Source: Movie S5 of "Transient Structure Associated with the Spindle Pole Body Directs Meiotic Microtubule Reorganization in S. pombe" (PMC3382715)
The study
The authors use electron tomography, immunogold labelling, biochemistry and live imaging to ask how fission yeast (Schizosaccharomyces pombe) organises its microtubules during meiosis, and what part is played by Hrs1 (also called Mcp6), a meiotic protein already known to be a component of the spindle pole body (SPB), the yeast's microtubule organizing center at the nuclear envelope.

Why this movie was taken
To follow Hrs1 and microtubules together in living cells. The cells are homothallic (h90) with otherwise normal Hrs1, induced to mate and enter meiosis at 30°C. Green: functional Hrs1-2×FLAG-GFP, expressed from its own locus. Magenta: mCherry-Atb2 (α-tubulin), showing microtubules. Grey cell outlines are also visible. There is a single merged panel; each frame is a deconvolved projection of 13 planes 0.6 µm apart, spanning the cell thickness. One frame per minute, played at 4 frames per second; no clock or scale bar is evident. The zygote at the bottom right is the one shown in the paper's figure.

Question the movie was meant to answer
How do the Hrs1 signal and the microtubules behave over time in zygotes undergoing meiosis, and how are their changes timed relative to each other?

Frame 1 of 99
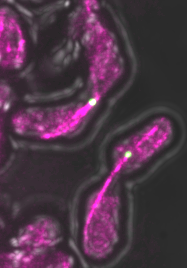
Two fission yeast zygotes, each formed by two mated cells now sharing one cytoplasm, appear to be in the horsetail stage of meiotic prophase. In other work on this yeast, the fused nucleus is hauled back and forth at this stage by its spindle pole body (SPB), which sits at the nuclear envelope and anchors microtubule minus ends. Dynein pulls on those microtubules, largely from the cell cortex, and the sweeping nucleus helps homologous chromosomes align and pair. The array must later give way to a meiosis I spindle, so the movie tests when Hrs1 arrives at and leaves the SPB relative to that switch.

Here each zygote concentrates Hrs1 in one compact focus, as expected if the parental SPBs have already joined, and tubulin converges on it. In the lower-right zygote, a long bundle runs from the focus through the mating neck and along the side of the partner cell; a shorter bundle lies in the other half. In the neighbouring zygote, the focus sits near the bend and a thicker bundle fans along one arm. Such one-sided arrays would suit pulling, but one frame cannot show movement. The nucleus is unlabelled, so its position must be inferred from the SPB.

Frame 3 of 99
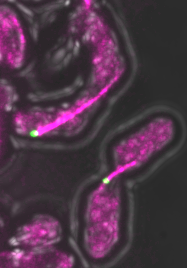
Both zygotes are in active horsetail movement, confirming the stage inferred earlier: the Hrs1-marked SPB is being hauled through the shared cytoplasm, presumably dragging the unlabelled nucleus. In the bent zygote, the SPB follows its leading bundle from near the bend toward the arm's end. Midway, microtubules extend both ahead, curving along the cortex at the tip, and behind. By this frame the leading bundle is gone and a long, thick trailing bundle reaches past the bend.

The lower-right SPB crosses the neck into the partner cell within a minute, its long leading bundle disappearing as a trailing bundle appears. It then backs into the neck, and that trailing bundle becomes the leading one. This pattern fits cortical dynein reeling in microtubules as they shorten, with regrowth behind setting up the return stroke, although neither motors nor plus ends are labelled. Pushing by trailing microtubules may contribute. Hrs1 stays in one compact focus at the bundle base throughout, so it travels with the SPB.

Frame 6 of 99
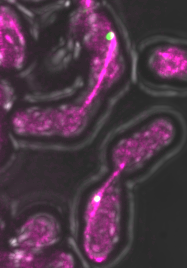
Both zygotes complete horsetail reversals, showing that the array repeatedly rebuilds itself on the opposite side of the SPB. In the bent zygote, the SPB leaves the arm's end slowly, then crosses the bend into the other arm within two more minutes. The formerly trailing bundle now leads and shortens, while a new one elongates behind until it stretches back to the bend.

The lower-right SPB returns through the neck into the cell where it began and slows there, with its thick trailing bundle lengthening through the neck. Within the next minute it sweeps back across, and microtubules now run ahead along the cell side toward a tubulin-rich tip. These are probably plus ends reaching the cortex, where dynein could engage. The slow turnaround, then fast stroke, suggests that microtubules must grow far enough for pulling to win.

Each Hrs1 focus stays compact through reversal, so the SPB apparently retains it while microtubules turn over. Slight offsets from the bundle end may reflect movement between exposures. No spindle has formed.

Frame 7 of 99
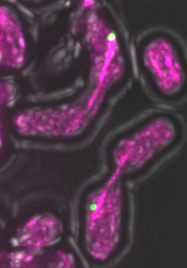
Both SPBs have slowed, fitting the turnaround phase between horsetail strokes. In the bent zygote, the SPB barely moves this minute. Its thick bundle still points back toward the bend but ends slightly short of its previous reach, so these microtubules are probably turning over without yet generating a productive return pull.

In the lower-right zygote, the SPB creeps only a little farther into its current half. The microtubules that ran ahead along the cell side have largely gone, leaving a short stub, and the tip has lost its brightest tubulin. The bundle behind still crosses the neck. Leading microtubules probably shortened or lost cortical contact, ending the stroke before the SPB reached the tip, although one-minute sampling could miss a brief pull.

Hrs1 remains a compact focus in both, so slowing and loss of leading microtubules do not require Hrs1 to leave the SPB. The neighbouring single cell has no detectable Hrs1 focus, as expected for a meiotic protein.

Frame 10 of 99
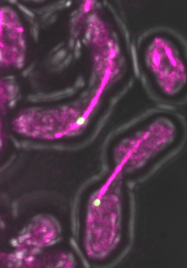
Both zygotes make new horsetail strokes, supporting the view that the earlier slowing was a turnaround. In the bent zygote, the SPB starts slowly, then speeds up over two minutes to reach the bend. It accelerates as leading microtubules run along the outer cortex of the bend, where dynein could pull along their sides. A trailing bundle absent at the start now spans much of the arm, rebuilding the next stroke's track.

The lower-right SPB makes a round trip: it crosses the neck within a minute, its leading bundle curving along the cortex to the partner's tip. A minute later that bundle is gone though the SPB has barely moved, so depolymerisation or detachment probably ended the pull. The bundle through the neck then takes over, and the SPB returns.

Hrs1 remains a single focus where opposing bundles meet. The neighbouring single cell instead builds separate lengthwise bundles, an interphase-like array lacking one dominant organiser.

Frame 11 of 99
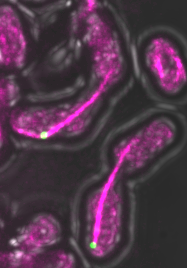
Both SPBs continue their strokes toward opposite cell ends, each covering more than a cell's width in this minute. In the bent zygote, the leading bundle keeps roughly its length as the SPB advances, and its far end slides forward along the outer cortex almost to the arm's tip. This minute therefore fits dynein pulling along microtubule sides better than reeling in by end-on shortening, although rapid turnover could look similar. The trailing bundle lengthens while its far end stays near the bend, so growth has roughly kept pace with the departing SPB.

The lower-right SPB nearly reaches its cell tip with no resolvable leading bundle. Its trailing bundle elongates, but its far end withdraws toward the neck and does not press on the partner's tip. Pushing from that tip is thus unlikely; short or brief leading microtubules probably pulled between exposures.

Hrs1 remains one bright focus at each SPB during these fast strokes, with no spindle yet.

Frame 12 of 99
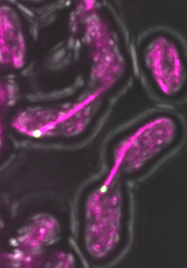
The lower-right zygote reverses its horsetail stroke in under a minute: the SPB leaves the cell tip and returns to the edge of the neck, more than a cell's width away. The former trailing bundle now leads. Its far end has advanced from just beyond the neck along the partner's cortex almost to its tip, while the bundle's overall length has changed little. This fits cortical dynein sliding the bundle forward by its sides better than end-on shortening, although growth at the tip matched by loss elsewhere could look the same. No clear trailing bundle has formed yet. A long pause is therefore not required at every turnaround, qualifying the earlier slow-then-fast pattern.

The bent zygote's SPB creeps only slightly toward its tip. Its leading microtubules are still bright but have shortened by about a quarter, with their far end already at the tip, and its trailing bundle has shortened a little. The stroke is probably running out of track rather than losing its microtubules altogether.

Hrs1 stays in one focus at the bundle base in both zygotes, through fast reversal and slowing alike.

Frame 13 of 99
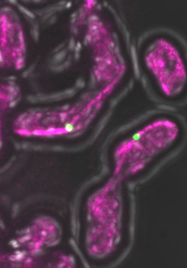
Both zygotes are mid-stroke, and the leading arrays suggest two modes of pulling. In the lower-right zygote, the SPB crosses the neck and advances nearly two cell widths into the partner. Its leading bundle, which kept its length during the previous minute, is now less than half as long while its far end stays at the partner's tip. Sliding along the cortex thus probably gave way to shortening once the plus ends reached the tip, with dynein still pulling. Fainter microtubules now trail back through the neck.

The bent zygote's SPB turns back toward the bend, bearing out the earlier view that its stroke was ending. Its leading bundle is dimmer but similar in length, and its far end advances around the bend, again fitting lateral sliding. A thick trailing bundle now reaches the arm's tip, so pushing could contribute here.

Hrs1 remains one compact focus between each pair of opposing bundles, while microtubule strength shifts from one side to the other.

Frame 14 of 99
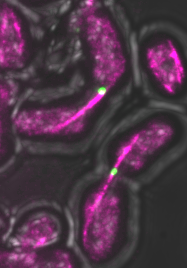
Both zygotes carry their SPBs on a fast stroke, and trailing microtubules appear to be dragged more than they push. In the bent zygote, the SPB travels more than a cell's width to the bend. The thick trailing bundle changes little in length, but its far end leaves the arm's tip by nearly the same distance. This weakens the earlier idea of pushing, except perhaps as an initial shove. The long leading bundle around the bend has nearly vanished, so pulling was probably coupled to its shortening, although it could have detached late in the stroke.

The lower-right SPB reverses well short of the partner's tip and re-enters the neck. Its former leading bundle now trails at similar length, with its end withdrawn from the tip. The faint microtubules through the neck have become a longer leading bundle along the opposite cell's side, where dynein could engage.

Hrs1 remains one focus per zygote, joined to whichever bundle dominates.

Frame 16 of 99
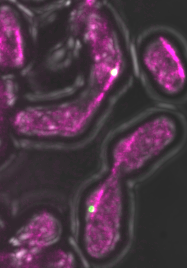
The lower-right zygote completes one pull and starts the next. Within a minute, its SPB travels nearly two cell widths to where the leading bundle's far end had lain along the cell's side, and that bundle is gone. This fits dynein reeling in microtubules as they shorten, and explains a turn short of the tip: the SPB ran out of leading microtubules. It then backs toward the neck. The thick part of the new leading bundle halves while its far end holds near the neck, and faint microtubules continue into the partner, where they could provide the pull.

The bent zygote's SPB slows after its fast stroke, creeping past the bend into the other arm with only short microtubules ahead. Its trailing bundle first lengthens with its far end in place, then thins and withdraws, so growth matches departure only briefly.

Hrs1 remains a single focus in each. In the bent zygote, its paler look reflects closer overlap with tubulin rather than clear Hrs1 loss.

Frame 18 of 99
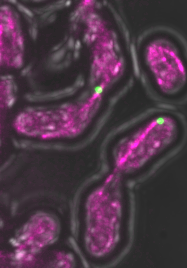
The lower-right zygote completes a neck-crossing stroke, supporting the earlier idea that faint microtubules in the partner could provide the pull. Its SPB moves nearly two cell widths across the neck behind a leading bundle, then nearly reaches the partner's tip as that bundle disappears. The SPB stops slightly beyond where the bundle had ended, so those microtubules probably slid or grew forward before being lost. The trailing array nearly doubles in length while its far end stays just across the neck, so growth apparently matches the SPB's departure, although it looks patchy in the neck.

The bent zygote finishes a turnaround: its SPB creeps onward for a minute, then reverses about a cell's width toward the bend. The formerly trailing bundle now leads but is thinner, and new tubulin along the outer cortex of the other arm may be its far end sliding ahead, where dynein could pull.

Hrs1 remains one focus per zygote, with no spindle.

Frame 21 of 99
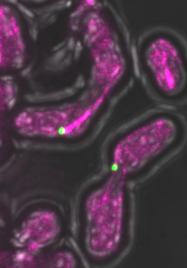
Both zygotes keep oscillating, but at different speeds. The lower-right SPB goes from cell tip to neck, into the partner, then back to the neck, nearly two cell widths each minute. On the inward run, a bundle reaches ahead through the neck; as it disappears, the SPB ends slightly beyond its far end, again suggesting sliding or growth before loss. The return brings the SPB back to the neck with only a short, faint leading array and no thick trailing bundle, so a few microtubules with cortical dynein may suffice for a fast stroke.

The bent zygote's SPB instead slows over three minutes as its leading bundle disperses. Its trailing bundle thickens near the SPB and thins toward the bend, so pulling is probably running out while the return array rebuilds.

Hrs1 stays in one focus per zygote. The neighbouring single cell gathers tubulin into a short dense bar without detectable Hrs1; bundled interphase microtubules or an early mitotic spindle could explain it.

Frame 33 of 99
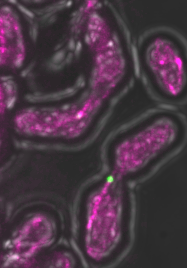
The bent zygote is leaving the horsetail stage, whereas its neighbour is still oscillating. In the bent zygote, the thick bundle collapses first, leaving thin, short microtubules while Hrs1 is still clear at the SPB. The SPB then drifts less than a cell's width toward the bend and hovers there instead of making full strokes. Several minutes after the bundle weakens, Hrs1 shrinks and nearly vanishes, leaving a compact spot dominated by tubulin. Closer overlap with tubulin cannot explain this loss as it did the earlier paler focus. Hrs1 probably leaves or is degraded as the SPB prepares for meiosis I, and the tubulin spot could be a nascent spindle, but no bar is resolved.

The lower-right SPB keeps shuttling through the neck with a bright Hrs1 focus and bundles that rebuild on alternate sides, so the loss follows each zygote's own meiotic timing and is not general bleaching.

The neighbouring single cell's bar gave way to several long bundles, favouring interphase microtubules over the mitotic spindle considered earlier.

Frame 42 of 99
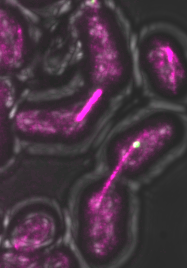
The bent zygote has switched from a horsetail array to a meiosis I spindle, confirming that the tubulin spot was nascent. Tubulin first condenses around the SPB into a thick mass with thin, tapering extensions, probably the last cytoplasmic microtubules. Within about four minutes of Hrs1 nearly vanishing, it is a clean-ended bar, which then lengthens steadily to just over a cell's width. No Hrs1 is detectable along it or at either end. Separated SPBs probably now direct nucleation into the nucleus, with kinesin-5 sliding antiparallel microtubules apart, although poles and chromosomes are unlabelled. The order here, cytoplasmic array lost, then Hrs1, then spindle, suits Hrs1 supporting the prophase array, but does not prove its removal triggers the spindle.

The lower-right zygote remains in prophase and still makes long strokes. Twice its SPB runs from the neck deep into one cell and back within a few minutes, the first time with only thin, short bundles, so few microtubules seem enough. It then runs almost to the other cell's tip trailing a long bundle, and reverses as that bundle shortens and leads. Its paler Hrs1 focus coincides with a field-wide focus shift, so it does not yet indicate loss.

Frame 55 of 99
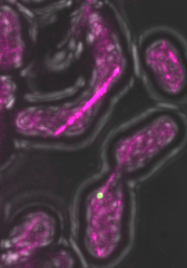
The bent zygote's meiosis I spindle moves from slow lengthening to fast elongation, probably the onset of anaphase I. For about seven minutes the bar grows only about a fifth, fitting a metaphase-like phase in which outward sliding is balanced while chromosomes are attached. It then roughly doubles in six minutes, thinning and staying straight across the bend. In other fission yeast work, midzone motors slide overlapping antiparallel microtubules apart at this stage while plus ends grow; the thicker middle and thinner outer parts now fit such overlap. A short microtubule briefly angles from one end toward the cortex, probably an astral one, although chromosomes and poles are unlabelled. Hrs1 stays undetectable, so elongation needs no visible pool of it at the poles.

The lower-right zygote continues horsetail strokes. Its SPB crosses the neck repeatedly, and its bright Hrs1 focus confirms that the earlier paleness was not loss. Bundles still rebuild, although the one beside the SPB is now thin.

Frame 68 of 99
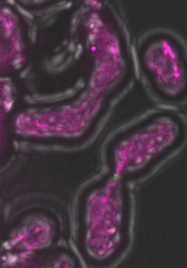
The bent zygote completes anaphase I and dismantles its spindle. Over four minutes the spindle lengthens by roughly another 40%, curving along the outer cortex as its ends move deep into opposite arms. It is reduced to a faint, broken line two minutes later. Short tubulin lines and spots then appear, shift and fade in each arm, one regrowing to most of a cell's width. These are more likely dynamic cytoplasmic microtubules than spindle remnants, as described for the interkinesis pause between the two divisions (PMC7295595), although chromosomes are unlabelled. No Hrs1 reappears along the spindle or at its ends, and no meiosis II spindle is visible yet.

The lower-right zygote appears to be leaving the horsetail stage. Its SPB makes one more full stroke into the partner and returns, then lingers around the neck with thin, patchy bundles. Hrs1 is still bright when this slowing begins, then shrinks and dims sharply over about four minutes. Cell outlines stay similar, so a focus shift explains this less well than earlier. The order matches the bent zygote: horsetail array weakens, then Hrs1 declines. No condensed tubulin spot has formed.

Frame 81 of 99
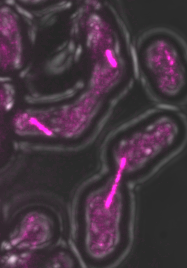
The bent zygote has entered meiosis II, while its neighbour has replaced its horsetail array with a meiosis I spindle. In the bent zygote, a compact tubulin spot appears in each arm almost together and becomes a dense bar within minutes, fitting two products sharing cell-cycle signals through common cytoplasm. One spindle lengthens slowly while the other levels off, so anaphase II is not evident. Neither shows Hrs1, so meiosis II assembly apparently needs no visible pool.

In the lower-right zygote, Hrs1 becomes undetectable first, confirming its loss. Faint microtubules through the neck outlast it, so the earlier "array lost, then Hrs1" order means weakening, not complete loss. Within about five minutes a bright bar forms; it then elongates to about 1.5 cell widths, aligning through the neck. Outward sliding and microtubule growth probably drive this, without a clear plateau yet. A bright Hrs1 focus briefly visible in another cell at the field edge argues against general bleaching.

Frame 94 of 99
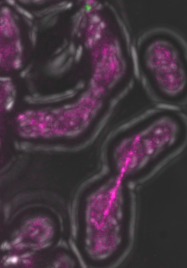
The bent zygote completes anaphase II as the lower-right zygote enters anaphase I, both without detectable Hrs1. The bent zygote's two meiosis II spindles stay compact, then elongate together, roughly doubling within about four minutes as they thin. Three minutes later only faint tubulin strands remain, and these then disperse. This synchrony supports shared cell-cycle signals in the common cytoplasm. Sliding then disassembly probably leaves four chromosome sets ready for spores, although neither DNA nor spore membranes are labelled.

The lower-right zygote now shows the plateau not evident before: its spindle holds its length for about six minutes, then nearly doubles it over the next seven, stretching deep into both cells. Tubulin shifts from thick ends with a thinner middle to a thicker middle with tapering ends, fitting half-spindles shortening while a midzone overlap persists. A short faint strand folding back from one end may be an astral microtubule.

A bright Hrs1 focus again appears in another cell at the field edge, confirming that Hrs1 remains detectable this late.

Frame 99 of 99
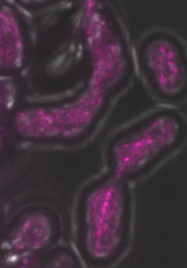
The lower-right zygote completes anaphase I and begins dismantling its spindle, following the sequence seen in the bent zygote. Its spindle lengthens by about a tenth in the first minute and is nearly a third longer after three, when its ends lie deep in both cells. Midzone sliding coupled to plus-end growth probably drives this. Tubulin then fades along the bundle without clear further lengthening, and by the end the spindle has broken at the neck, leaving a strand in each cell. Overlap has probably been lost and the microtubules are depolymerising; no meiosis II spindle has formed. Hrs1 remains undetectable throughout.

The bent zygote keeps only diffuse tubulin, consistent with having left meiosis II, although spores cannot be resolved.

The Hrs1 focus at the field edge comes and goes between minutes, fitting an SPB still oscillating in a prophase zygote. Overall, visible Hrs1 accompanies the horsetail array and is lost before either zygote's meiosis I spindle, but this timing alone does not establish causality.

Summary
During meiotic prophase, one SPB in each zygote gathers cytoplasmic microtubules into bundles and is hauled back and forth, presumably by cortical dynein and with the unlabelled nucleus in tow. Both zygotes oscillate from the start, and bundles shrink on one side of the Hrs1-marked SPB as they rebuild on the other. In the bent zygote the bundle collapses at about 23–25 min, and Hrs1 falls steeply from about 28 min and is lost by 33 min. A meiosis I spindle bar is evident by about 36 min, elongates rapidly from roughly 48 min and is dismantled by about 61 min. Short dynamic microtubules then bridge the gap until two meiosis II spindles appear at about 69 min; these elongate from about 84 min and have dispersed by 93 min. The lower-right zygote runs roughly 35–40 min later: its oscillations wane and Hrs1 falls from about 63 to 68 min, a spindle bar forms by about 73 min, and anaphase I elongation follows between about 88 and 96 min. By 98 min its spindle has broken at the neck.

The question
The movie answers the timing question clearly for two zygotes. Hrs1 stays in one compact focus at the SPB where microtubules converge while the horsetail array oscillates (frames 1–21; lower-right, to frame 63). The array weakens before Hrs1's steep fall over about five minutes, and a spindle bar forms about four to five minutes after Hrs1 is lost (bent zygote, frames 21–42; lower-right, 55–81). The Hrs1 focus is saturated on display and the bent zygote's had already shrunk somewhat before its bundle collapsed, so the start of the decline is less certain than its end. Hrs1 remains undetectable through meiosis I in both, and through meiosis II in the bent zygote, fitting earlier reports that it is degraded before meiosis I segregation (PMC1885245). The later loss in the neighbour and a late focus in another cell argue against bleaching. Hrs1's first arrival was not recorded, and whether it builds the array, or its loss permits the spindle, is untested.

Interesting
1. Leading bundles sometimes keep their length while sliding along the cortex, then shorten as the SPB approaches (frames 11–13); some fast strokes show almost none. Dynein may switch between lateral and end-on pulling. Moderately sure, given one-minute sampling. Image labelled dynein and plus ends every few seconds, with photobleached marks on bundles.

2. The array thins while Hrs1 is still bright in both zygotes; in the lower-right one, bundles are generally thinner after about 20 min although its Hrs1 focus holds for another half hour and long strokes continue. Something besides Hrs1 abundance, perhaps its modification, partners or cell-cycle kinases, may lower nucleation or bundling; some tubulin dimming may be bleaching. Fairly sure of the order, unsure of the cause. Quantify Hrs1, γ-tubulin and tubulin at the SPB together without saturation, and test Hrs1 that persists or cannot be phosphorylated.

3. The bent zygote's two meiosis II spindles appear and elongate almost together in separate arms, while neighbouring zygotes differ by tens of minutes. Shared cytoplasmic signals could coordinate them. Sure of the synchrony in this one zygote, less of the mechanism; synchronous meiosis II spindles are also reported elsewhere (PMC7295595). Measure many zygotes with cyclin and anaphase reporters, and perturb one spindle by laser.

